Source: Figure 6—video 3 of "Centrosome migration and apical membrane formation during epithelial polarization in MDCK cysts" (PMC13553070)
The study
The authors use MDCK (dog kidney epithelial) cells in several culture conditions, film them through cell division, and examine how centrosome position, apical membrane proteins and polarity regulators relate to one another.

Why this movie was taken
Most of the study follows single cells becoming two-cell cysts; this movie instead looks at division in an already polarized epithelial sheet, grown for about 3 days on a Transwell insert. No knockout or inhibitor is described. Magenta is PACT-mKO1 (centrosome marker), green is EGFP-Gp135 (apical membrane protein), white is SiR-tubulin (live microtubule dye). Confocal imaging, one frame every 10 min for 2 h (13 time points; the file holds more frames than this, so some repeat or are transitions). The frames supplied appear to be a side view (x–z) with the green layer at the top; whether other views appear is not certain. The clock shows hours:minutes, with 00:00 the first frame of anaphase onset. Scale bar 10 µm.

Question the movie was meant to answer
During division in a polarized sheet, where are the centrosomes relative to the apical membrane and the microtubules, and does this change over time?

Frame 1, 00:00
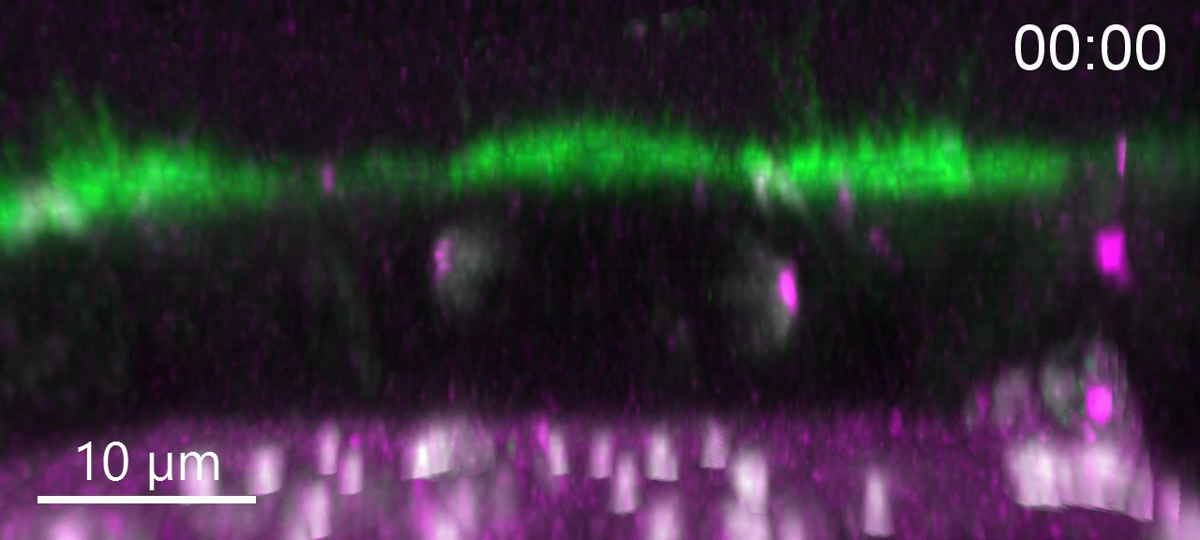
MDCK cells in this polarized sheet face two ways: Gp135 (podocalyxin) marks the free apical surface, while the base rests on the porous Transwell filter, whose dye-filled pores probably give the bright columns below. In interphase epithelia, centrosomes typically sit just under the apical membrane, where they can support a cilium, and many microtubules run along the apicobasal axis. Mitosis interrupts this arrangement, because the duplicated centrosomes become spindle poles and must later find their way back. The movie asks where they go relative to the Gp135 surface, and when.

The central cell is at anaphase onset. Its two PACT-marked centrosomes lie about 16 µm apart at similar depths, roughly midway between apex and base, each with tubulin on its inward side, as expected of spindle poles. The spindle therefore lies nearly parallel to the sheet, an orientation that would place both daughters within the epithelium. Gp135 still forms a gently domed cap above it, so apical identity persists although both centrosomes are several micrometres below that membrane. Small PACT spots near the apical layer on either side may be neighbours' interphase centrosomes, and the short tubulin-rich structures at the apical surface could be cilia or apical microtubule bundles; this single view cannot settle either.

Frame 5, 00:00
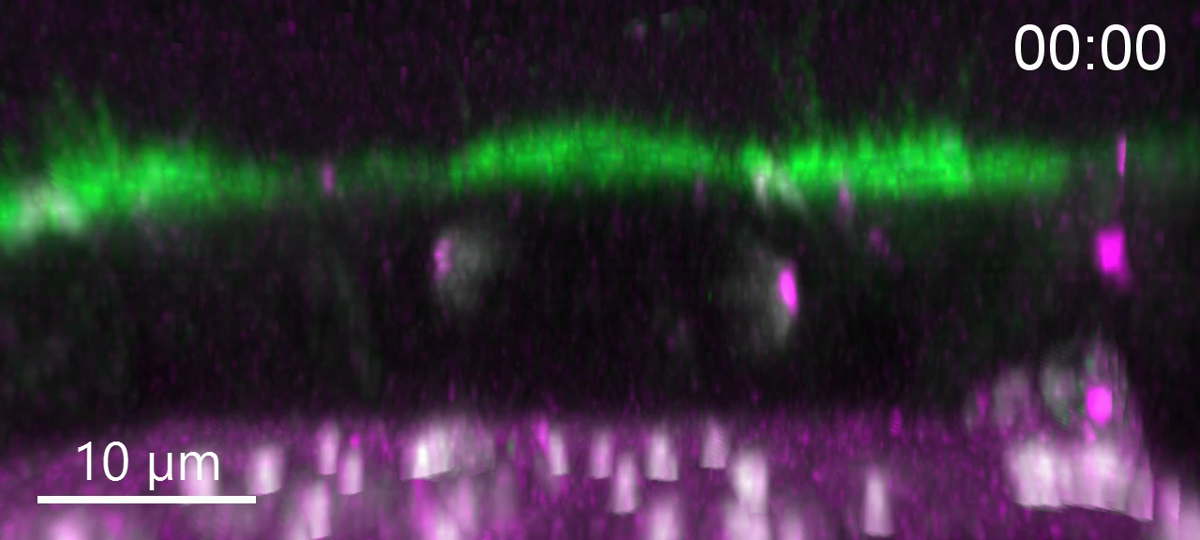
The dividing cell is still at anaphase onset. The clock has not advanced and the cell's PACT-marked poles, tubulin and Gp135 cap are all unchanged, so this is the same time point held on screen, not a pause in mitosis. In mammalian cells anaphase usually runs its course within minutes, so the next real time point, 10 min later, could already show a cell in telophase or cytokinesis.

The held view does give a baseline: both spindle poles sit roughly 3–6 µm below the Gp135 layer, the one nearer the brightest apical tubulin slightly deeper than its partner. Any later approach of the centrosomes to the apical membrane can be measured against that gap.

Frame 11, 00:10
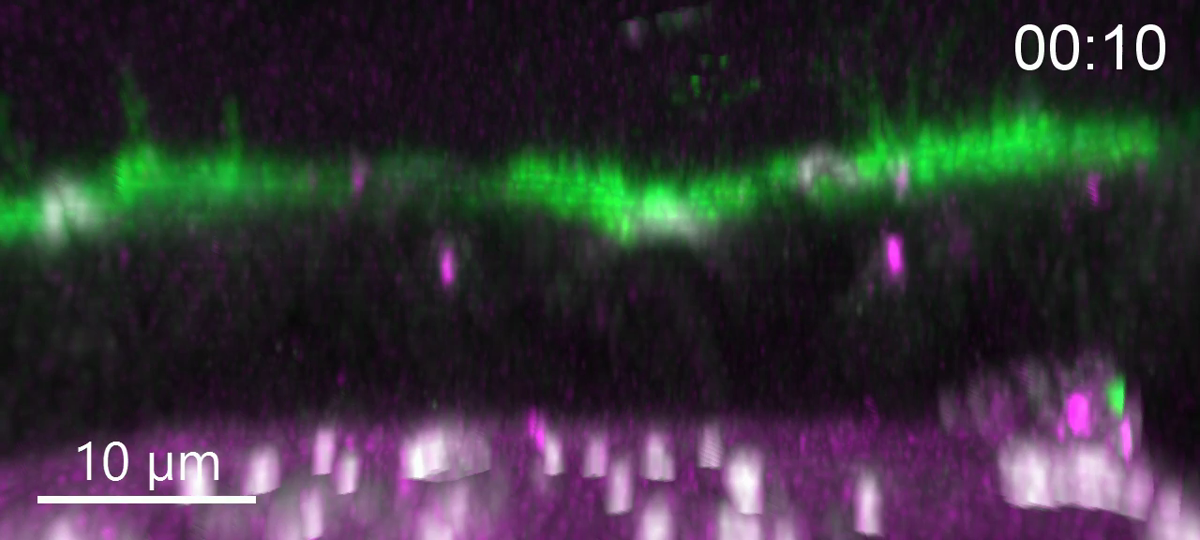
The cell has gone from anaphase onset to cytokinesis within 10 minutes, and its furrow is probably well advanced towards the apical side, although no membrane or ring marker shows it directly. The domed Gp135 cap has sunk about 2–3 µm into a shallow V, with a compact tubulin bundle directly under the notch, almost exactly halfway between the two PACT spots. That is where the midbody should be, formed as the contractile ring squeezes the central spindle's microtubules together. In polarized epithelia, furrow ingression is faster from the basal than from the apical side, which puts the midbody at the apical surface (PMC7873843); the same asymmetry is reported in MDCK cysts (PMC5117205). Gp135 persists across the notch, so both daughters probably inherit apical membrane.

The centrosomes are now about 20 µm apart and have lost most of their adjoining tubulin, consistent with spindle disassembly. Both still lie roughly 4 µm below Gp135. One has risen about 1.5 µm, but neither has docked apically, so at this stage the apical membrane is meeting midbody microtubules rather than centrosomes.

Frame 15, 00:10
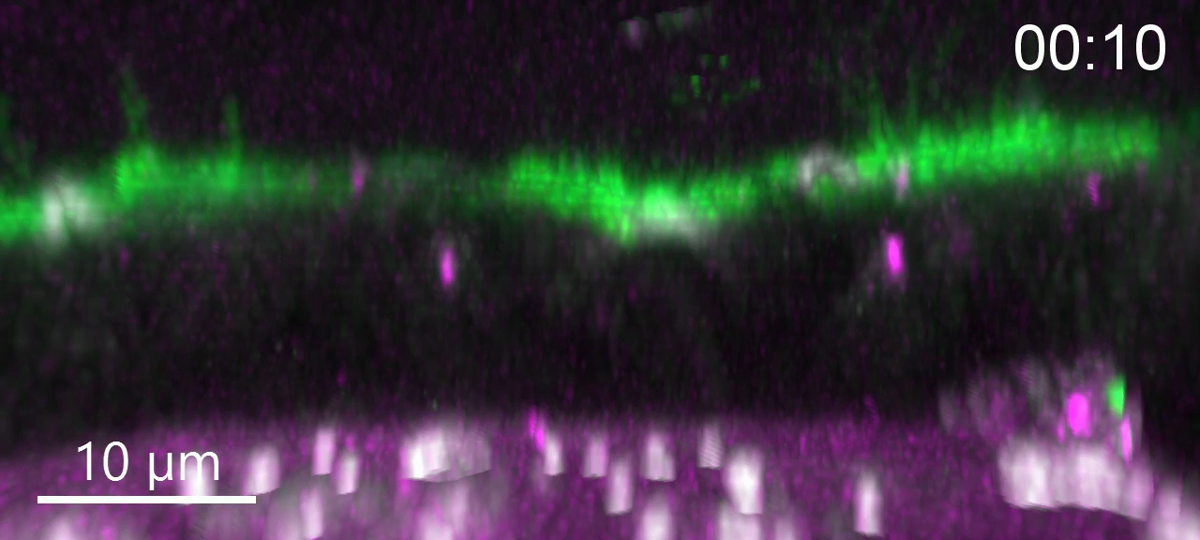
The daughters are unchanged because this is the 00:10 time point still held on screen, so no biological time has passed and nothing can be said about how fast the centrosomes move.

The view does show how the new daughters are arranged. Within the dividing pair's own cap, Gp135 is brightest on one side of the presumed midbody, while each PACT-marked centrosome sits about 10 µm away towards the outer end of its daughter. One lies beneath very faint Gp135; the other lies beneath a separate bright patch, set off by a dim gap, that probably belongs to a neighbour. Apical protein of the pair is therefore concentrated nearer the midbody than the centrosomes. To reach that region they would have to move inward as well as up, whereas returning to the nearest apical membrane would take only a rise of about 4 µm. Later time points can separate these routes.

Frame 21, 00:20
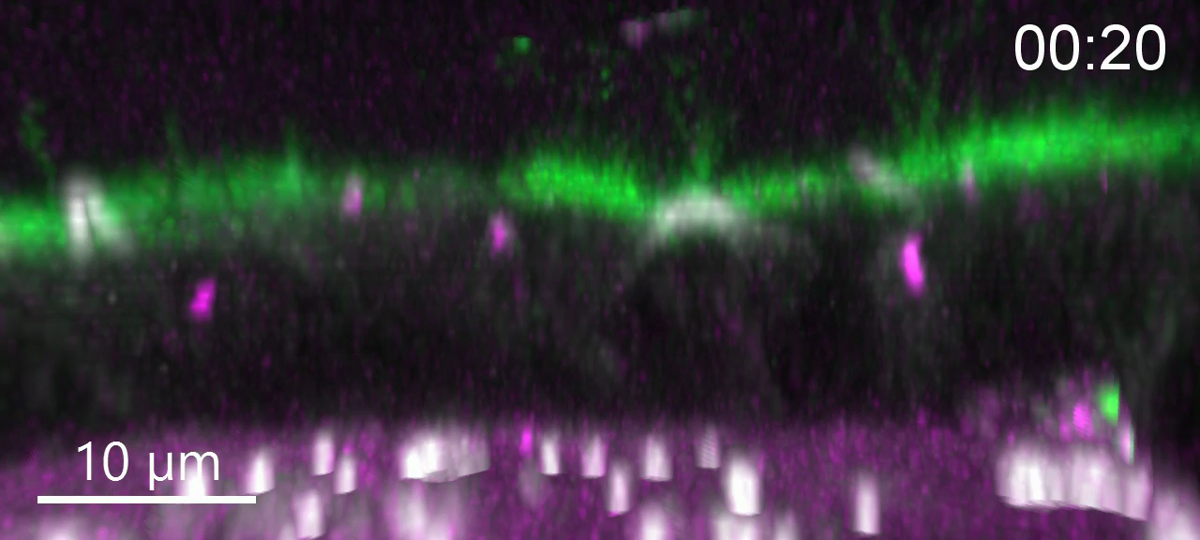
The daughters are in late cytokinesis, and one centrosome has probably begun returning to the apex while its sister has not. One daughter's PACT spot has risen about 1.5 µm, cutting its gap below Gp135 to about 2 µm; its partner still lies about 4 µm below. The pair has also closed from about 20.5 to 19 µm. Most of this is the rising centrosome, which shifted about 2.4 µm sideways while the presumed midbody drifted about 1–1.5 µm the same way and the filter pores stayed still. Its path is therefore inward as well as upward, and the clear change is in one cell only.

The presumed midbody tubulin is now a bright arch about 5 µm across, its faint arms descending into both daughters, consistent with a microtubule bridge still linking them apically. Gp135 is weaker where this arch meets the surface and strongest beside it.

A bright PACT spot has appeared deeper, about 23 µm from the midbody. It is probably a neighbour's centrosome entering the view, but if it were the missing pole, the apparent rise would be wrong.

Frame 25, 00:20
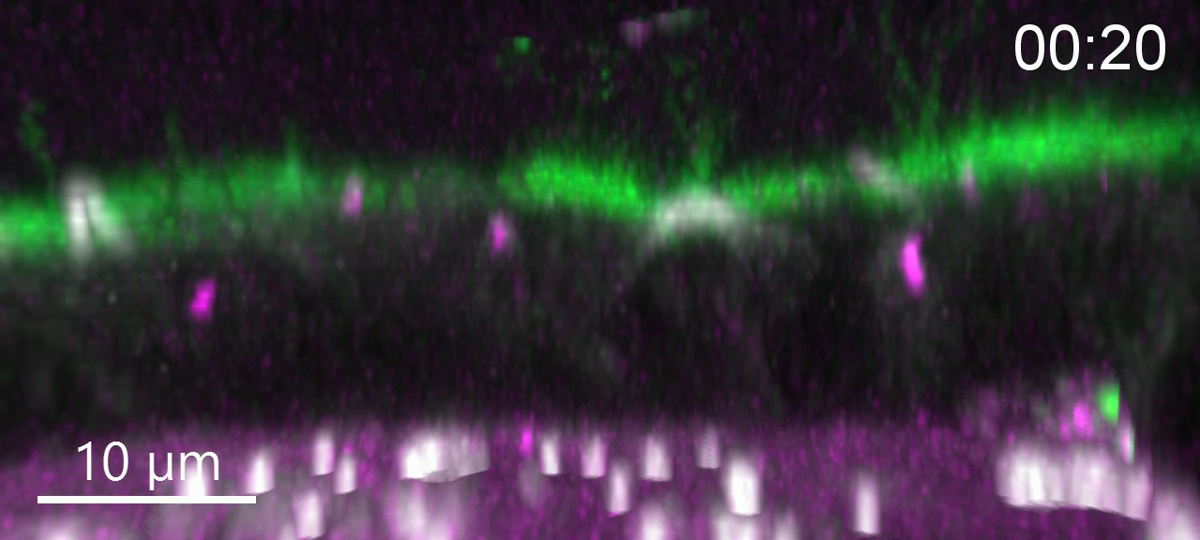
The daughters have not changed, because this is the 00:20 time point still on screen. The one-sided rise therefore remains a single 10-minute step, and its speed cannot be refined.

The held view does show where that step has taken the centrosome. The higher PACT spot sits just beneath the outer edge of its daughter's strong Gp135 patch, with only very faint tubulin below it, about 9 µm from the presumed midbody. It has moved up by about 1.5 µm and inward by roughly 1 µm relative to the midbody, a slanting path that one step cannot assign to either target. The lower PACT spot is stretched about 2.5 µm along the apicobasal axis. It may contain two centrioles beginning to separate, but optical blur in depth could stretch it similarly. Neither centrosome has a tubulin focus comparable to the apical arch, so the brightest microtubules near the shared apical surface still belong to the presumed midbody.

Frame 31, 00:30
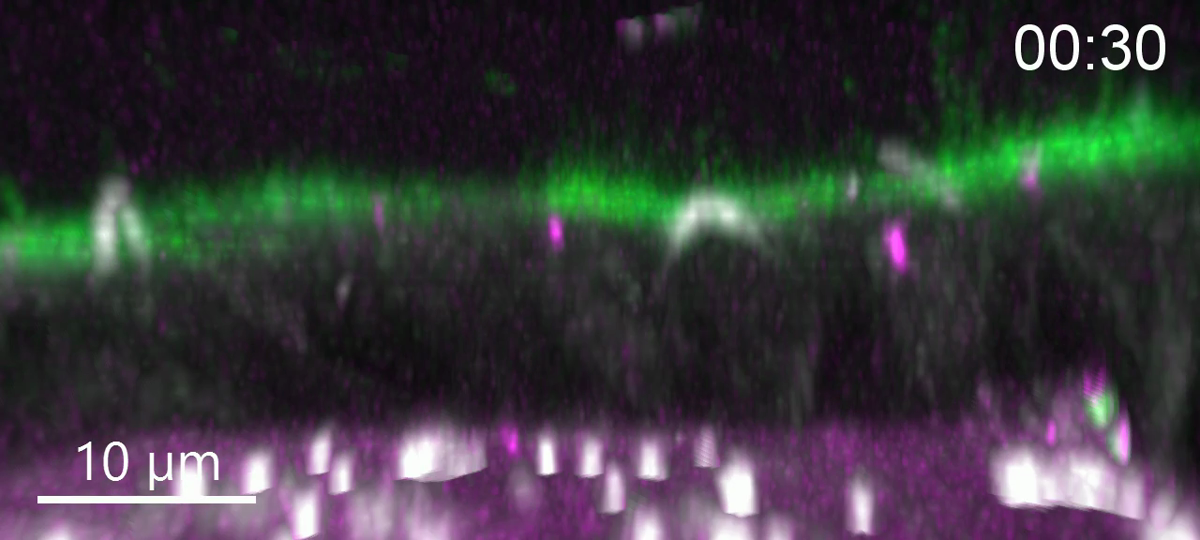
Both daughter centrosomes are now moving inward toward the presumed midbody. The PACT spots have closed from about 19 to 16 µm apart. The higher one travelled about 2.5 µm sideways at nearly constant depth, just under Gp135. Part of that may be shared drift, since apical structures in neighbours shifted about 1.5 µm the same way. Its lagging sister moved about 0.7 µm inward against that drift and rose about the same amount, which makes its shift more convincing. It still lies about 3 µm below Gp135.

The higher centrosome stays beneath the outer edge of its daughter's strong Gp135 patch, which shifted with it, so centrosome and apical domain may be moving together. The tubulin arch persists between the daughters, suggesting abscission is incomplete; microtubules might guide the centrosomes, but no track links them here.

A neighbouring apical tubulin structure has the same two-armed shape, so it is probably an older midbody bridge rather than a cilium. The deep PACT spot has gone, leaving its identity open.

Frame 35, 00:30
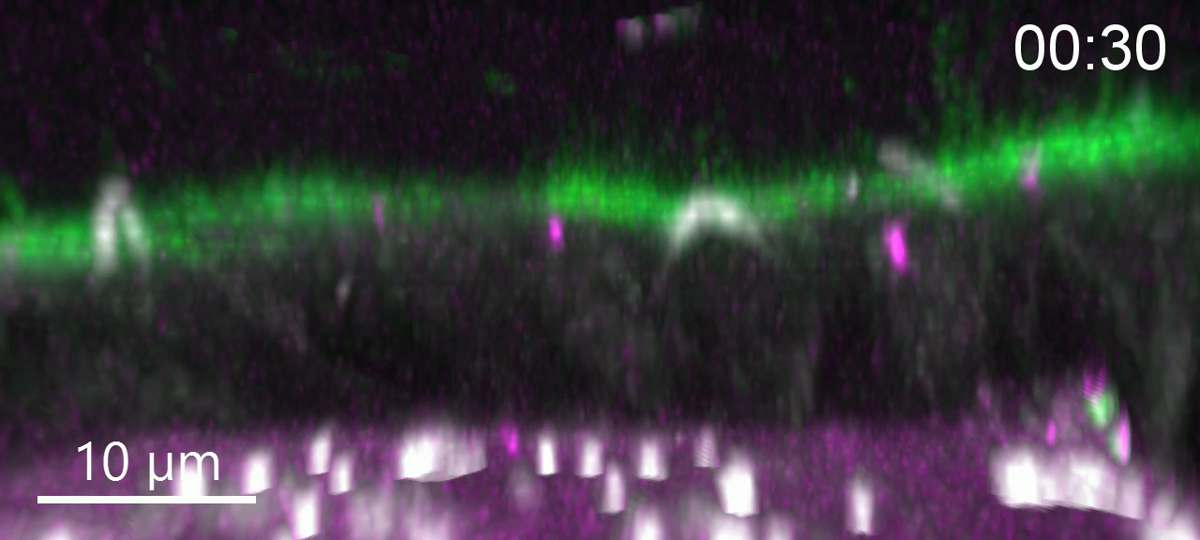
The daughters have not changed, because this is the 00:30 time point still on screen. The inward shift of both centrosomes together therefore rests on one 10-minute step, and whether it continues is untested.

The held view does show how far each centrosome still has to go. Two fainter PACT spots in flanking cells overlap the Gp135 layer itself. If these are interphase centrosomes, they mark the docked position, and both daughters' centrosomes fall short of it, by about 2 µm in one and 3 µm in the other. The daughters also differ. The centrosome closer to the apical membrane is also closer to the presumed midbody (about 7 versus 8.5 µm), and its daughter has the stronger Gp135 beside the tubulin arch. Centrosome return and apical Gp135 enrichment could be linked, but one pair cannot show which leads, and unequal Gp135 could simply reflect how this slice cuts the two cells.

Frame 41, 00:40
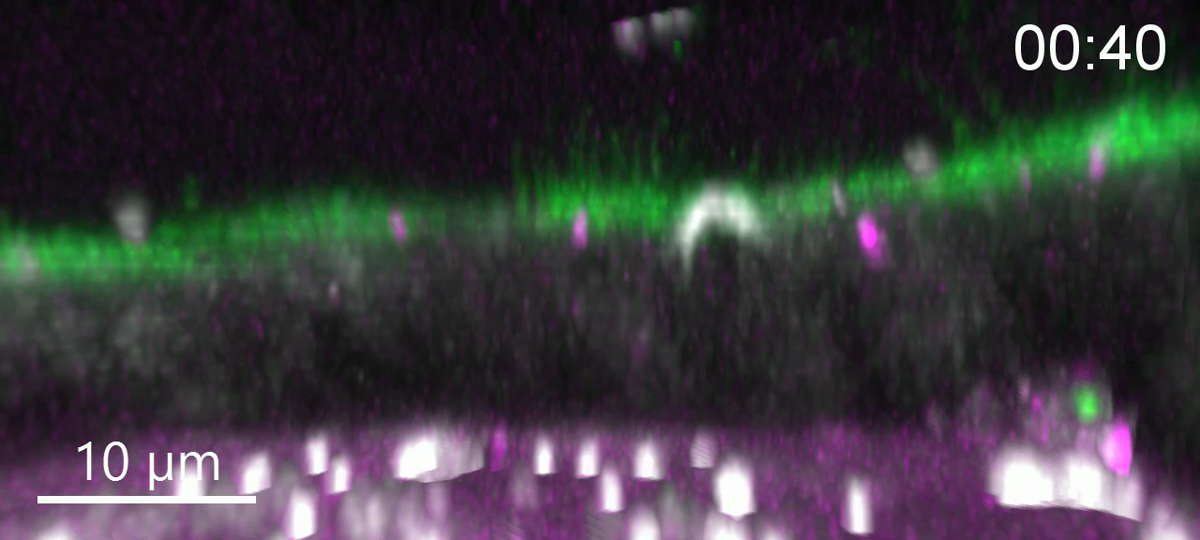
Both daughters' centrosomes keep moving toward the presumed midbody, which strengthens the case for directed inward movement. The PACT spots have closed from about 16 to 13 µm apart, and now lie roughly 6.5 and 7 µm from the tubulin arch. Each moved a little over 1 µm, in opposite directions, so shared drift cannot explain the approach. The lagging centrosome also rose about 0.5 µm, to about 2 µm below Gp135. Its sister kept its height above the filter, as it has since 00:20, yet its upper end now meets the layer's underside because the surface above it has sunk about 0.6 µm. One centrosome is climbing to the apical membrane while the membrane is coming down to the other.

The daughters' tubulin arch is brighter and more steeply bowed into the apical surface, so the microtubule bridge probably remains intact. In a neighbouring pair, the two-armed structure has lost its arms, leaving a compact tubulin body on the outer side of Gp135. That fits abscission leaving a midbody remnant on the apical surface, although the arms may simply have left this slice. Microtubule- or actin-based pulling could move the centrosomes, but neither is resolved here.

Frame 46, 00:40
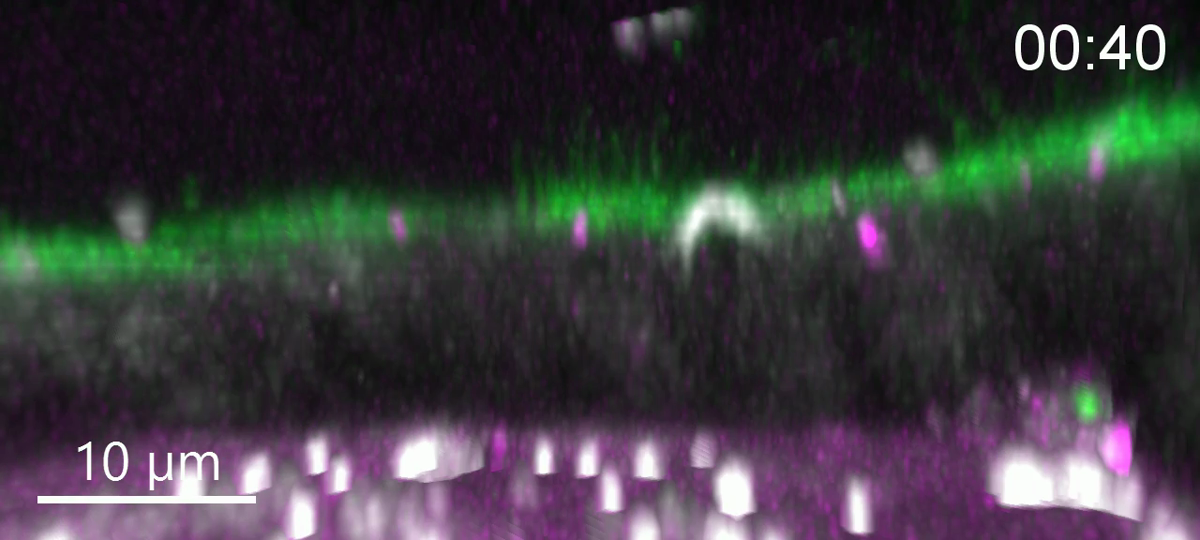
The daughters have not changed, because this is the 00:40 time point still on screen. Whether their centrosomes continue all the way to the presumed midbody therefore remains open.

The held view does show a short tubulin rod, about 2 µm long, crossing the Gp135 layer of the daughter with the lower centrosome. Its base lies about 1 µm from that PACT spot, on the midbody side, and both tilt the same way. It could be microtubules linking the centrosome to the apical cortex, or a cilium. However, cultured epithelial cells usually regrow cilia later than 40 minutes after anaphase onset, and this centrosome has not docked. A neighbour's cilium overlapping in this slice is also possible. If the rod belongs to this daughter, the centrosome should stay with it as it rises.

The other daughter's PACT spot has no comparable rod, so apical approach does not visibly require one.

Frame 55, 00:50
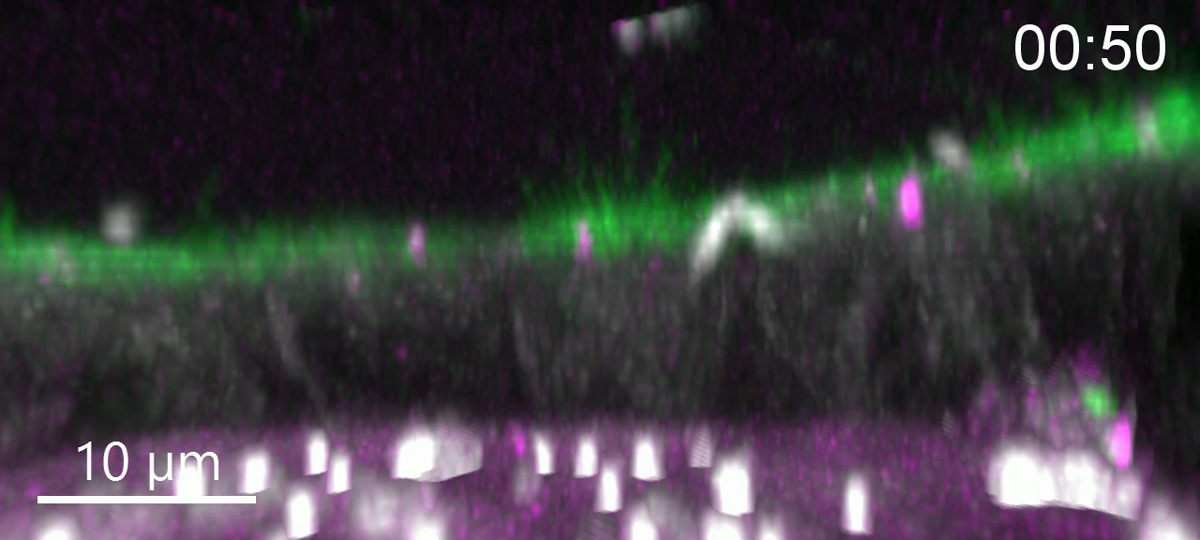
The daughters' centrosomes are now reaching the apical membrane, but their inward approach to the presumed midbody has stopped. The centre of one PACT spot lies within the lower Gp135 layer for the first time, much like the neighbours' docked spots. It sank about 0.5 µm, so it did not climb there: the surface sank further, by about 1 µm, and enclosed it. Its sister rose about 1.5 µm, so that its upper end now overlaps the layer while its centre lies roughly 1 µm below the layer's middle. The two have reached almost the same relation to the apical membrane by different means.

The centrosomes have separated from about 13 to 15 µm. Much of this probably reflects stretching or sliding of the sheet, since nearby apical structures shifted about 1.3 µm the same way as the rising centrosome. My case for sustained directed inward movement is therefore weaker. The tubulin rod moved with those structures while the centrosome rose past it, making a fixed link or cilium less likely.

Faint apicobasal tubulin strands are clearer below both centrosomes, suggesting interphase microtubules are returning, although neighbours show them too, so a changed slice or further dye uptake may contribute. The sharper, two-armed arch still suggests an intact bridge, so apical docking can apparently precede abscission.

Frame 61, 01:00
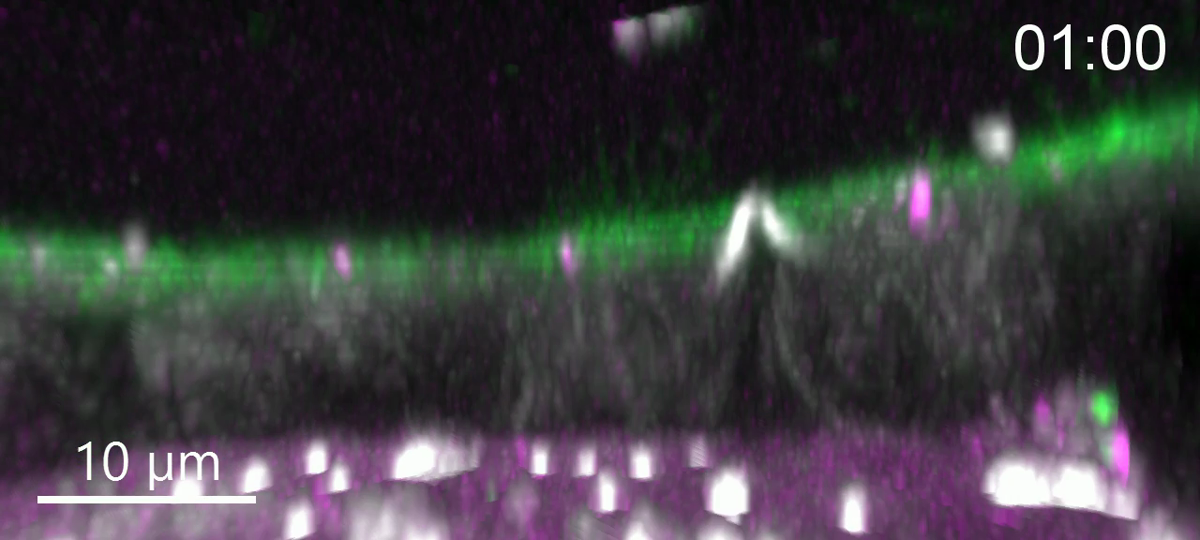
The daughters' centrosomes are holding at the apex, not travelling on to the midbody. One PACT spot still lies within the Gp135 layer and its sister stays about 1 µm below its centre, yet they have separated further, from about 15 to 16 µm. Most of the widening is on the docked centrosome's side, where its gap to the tubulin arch grew from about 7 to 8.5 µm; the other gap barely changed. Apical position and closeness to the midbody are therefore separable here, and the earlier inward movement now looks transient. Daughter spreading could contribute.

The arch has sharpened into a steep inverted V, with a dim gap between two bright arms. That resembles a midbody's dense centre flanked by microtubule bundles, though the gap could also be early severing. Below it, a tubulin-poor cleft bordered by apicobasal strands probably marks the new lateral contact between daughters. A compact tubulin body outside the neighbouring Gp135 surface shifted about 2 µm, more like a mobile midbody remnant than an anchored cilium.

